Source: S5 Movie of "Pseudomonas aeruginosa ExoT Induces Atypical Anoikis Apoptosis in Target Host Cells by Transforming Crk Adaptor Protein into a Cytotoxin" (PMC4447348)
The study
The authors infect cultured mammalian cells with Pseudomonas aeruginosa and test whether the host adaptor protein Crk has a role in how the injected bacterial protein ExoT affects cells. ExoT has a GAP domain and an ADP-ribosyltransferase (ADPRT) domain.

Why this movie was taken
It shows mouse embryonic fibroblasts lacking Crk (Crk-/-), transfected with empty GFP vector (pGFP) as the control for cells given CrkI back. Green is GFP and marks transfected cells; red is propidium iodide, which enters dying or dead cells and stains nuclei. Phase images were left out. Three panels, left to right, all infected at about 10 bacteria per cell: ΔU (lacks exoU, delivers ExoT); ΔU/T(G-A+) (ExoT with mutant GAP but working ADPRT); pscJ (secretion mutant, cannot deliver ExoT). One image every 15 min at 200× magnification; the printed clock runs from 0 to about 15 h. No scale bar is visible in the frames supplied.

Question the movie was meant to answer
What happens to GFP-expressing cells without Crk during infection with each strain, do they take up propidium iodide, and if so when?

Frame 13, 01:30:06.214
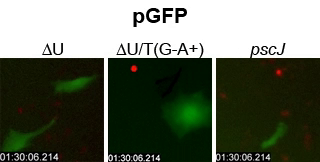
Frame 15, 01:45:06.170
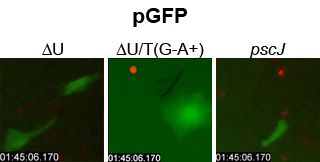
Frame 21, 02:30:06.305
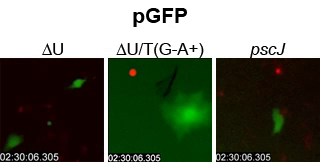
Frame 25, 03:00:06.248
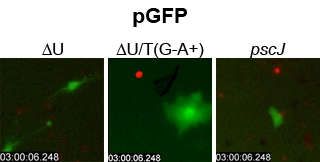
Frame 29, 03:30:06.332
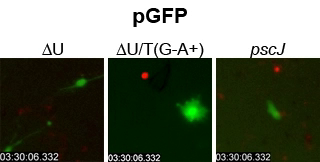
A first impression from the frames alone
Crk-null cell loses its spread shape without working GAP, after its margin becomes pointed. Seen: the cell is broadly spread, its edge shows sharp corners with concave arcs by about 1:45–2:30 and knobs by 3:00, then all margins draw in within about 30 min around 3:15 and it becomes a smooth compact body by 5:15, without division. Inference: concave edges between pinned corners suggest rising tension before release. With neither Crk nor working GAP, the ADPRT may act on CrkL or actin, or the cause may be ExoT-independent or mitotic arrest. Changing contrast may exaggerate the early pointed edge.

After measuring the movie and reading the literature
Cells lacking Crk still round up when infected
Two of two filmed mouse cells without working Crk, infected with bacteria whose ExoT has a mutated GAP domain, lost their spread shape about three hours in and showed no death-dye staining for the rest of the film, but the missing bacterial control leaves open whether ExoT itself caused the rounding.

What is missing comes first: these movies have no effector-less or doubly dead ExoT strain, so the cause of the rounding is untested. The films show shape and PI only.

Fibroblasts without CrkI/II were filmed because they resist rapid ExoT killing. They do not resist the change in shape. In the ΔU/T(G-A+) panel, one spread GFP cell develops concave edges from about 1:45, forms a knob by 2:45-3:00, loses half its footprint in one 15-min step (3:00 to 3:15) and is a smooth ball of about one fifth its earlier area by 5:15. Thresholds set to the cell's own peak keep the corners, so the changing background exaggerates but does not invent them. It shows no PI-bright nucleus and no daughters to 15 h (and by eye).

The collapse repeats in 1 of 1 testable movie. In S8, Crk-/- cells carrying inert CrkI round by 3:45: 1 of 1 G-A+ cell and 2 of 2 ΔU cells. Thus 2 of 2 G-A+ cells, and 6 of 6 when the GAP-competent ΔU cells are added. No pscJ cell rounds lastingly (0 of 2).

Results against a simple reading: the S5 pscJ cell becomes oval near 7 h before re-spreading; the S8 pscJ cell becomes strongly pointed without collapsing and shrinks slowly; the S8 G-A+ cell contracts with thin tails instead of corners, and elongates again near 12 h. The pointed margin is therefore neither specific nor repeated, and 'rising tension' is unsupported. Adhesion loss between surviving attachments would look the same.

Best reading: loss of spreading needs secretion but not CrkI/II. ADPRT is the likelier driver: alone it removes adhesion puncta in HeLa, unlike the doubly dead form, and purified ExoT modifies actin and CrkL. But the authors omitted the effector-less strain because secretion alone is harmful, so injection itself remains a rival.

The source prints these cells, spread then round, in Fig 5A and S3 Fig, and in the text read discusses only death. Adhesion counts in infected cells are HeLa only; those in Crk-/- cells are uninfected. Absence of PI is weak evidence of survival: 55-60% of such cells eventually die, at a mean of 14-15 h, near the end of S5 and after S8 ends.

The nearest paper opened, PMC12770572, found ExoT rounding reduced, not described as abolished, in Crk-deficient epithelial cells. New here is only that a GAP-mutant strain rounds 2 of 2 Crk-null fibroblasts: a modest new case of a known kind, which suggests that rounding alone does not bring on the fast death.

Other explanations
(1) Injection machinery or another injected factor: 0.25. For: authors left out ΔU/ΔT because secretion alone is cytotoxic. Against: they call that death necrotic and abrogated by ExoT; in NCI-H292 a strain without ExoS/ExoT did not cause rapid retraction. (2) Generic infection stress or poor health: 0.12. For: S5 pscJ cell rounds transiently; S8 pscJ cell shrinks to about 54% of its peak area; about 50% die in mock (Fig 5B). Against: pscJ re-spreads or stays spread while 6 of 6 in the ExoT arms stay compact for hours. (3) Mitotic arrest: 0.05. For: smooth sphere, no chromatin marker; an S7 cell shows division is possible in this line (by eye). Against: same 2-4 h window in 6 of 6, tails in most, no division for up to about 10 h. (4) Residual GAP activity of R149K: 0.03, untested. (5) Focus or display artefact: below 0.03 for the collapse; about 0.2 for the sharpness of the early corners.

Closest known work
Nearest, opened: PMC12770572: Crk-/- NCI-H292 cells with CrkL intact and traces of Crk left showed reduced ExoT rounding, restored by CrkII but not CrkI. Same: ExoT rounding in Crk-deficient cells, described as reduced, not abolished. Differs: GAP-competent ExoT, epithelial cells, incomplete knock-out. Opened: PMC9787417: purified ExoT modifies actin, partly blocks polymerisation, modifies CrkL SH2; no Crk-null or infected-cell test. Opened: PMC4447348 (source). Opened at keywords: PMC4260429, Crk family and knock-outs. Abstract only: PMC2265438, Crk in P. aeruginosa uptake. Left as new: contraction of 2 of 2 Crk-null fibroblasts under the GAP-mutant strain, not commented on in the source passages read, and the pointed outline of 1 cell.

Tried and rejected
Display origin of the corners (peak-normalised contours keep them). Refocusing before collapse (edge gradient flat). PI hidden in the saturated ball (red at most 68 versus 255; S8 cells judged by eye only). Pointed edge as a specific prelude: rejected, the S8 pscJ cell has it without collapse and the S8 G-A+ cell collapses with tails. GFP loss at collapse: integral falls from about 102,000 to 62,000, but display gain varies and pixels saturate, so no claim. HeLa S3 as a second separation of rounding and death: already round at time 0. S8 lower ΔU segmentation fails before 3:45 and after about 9:45.

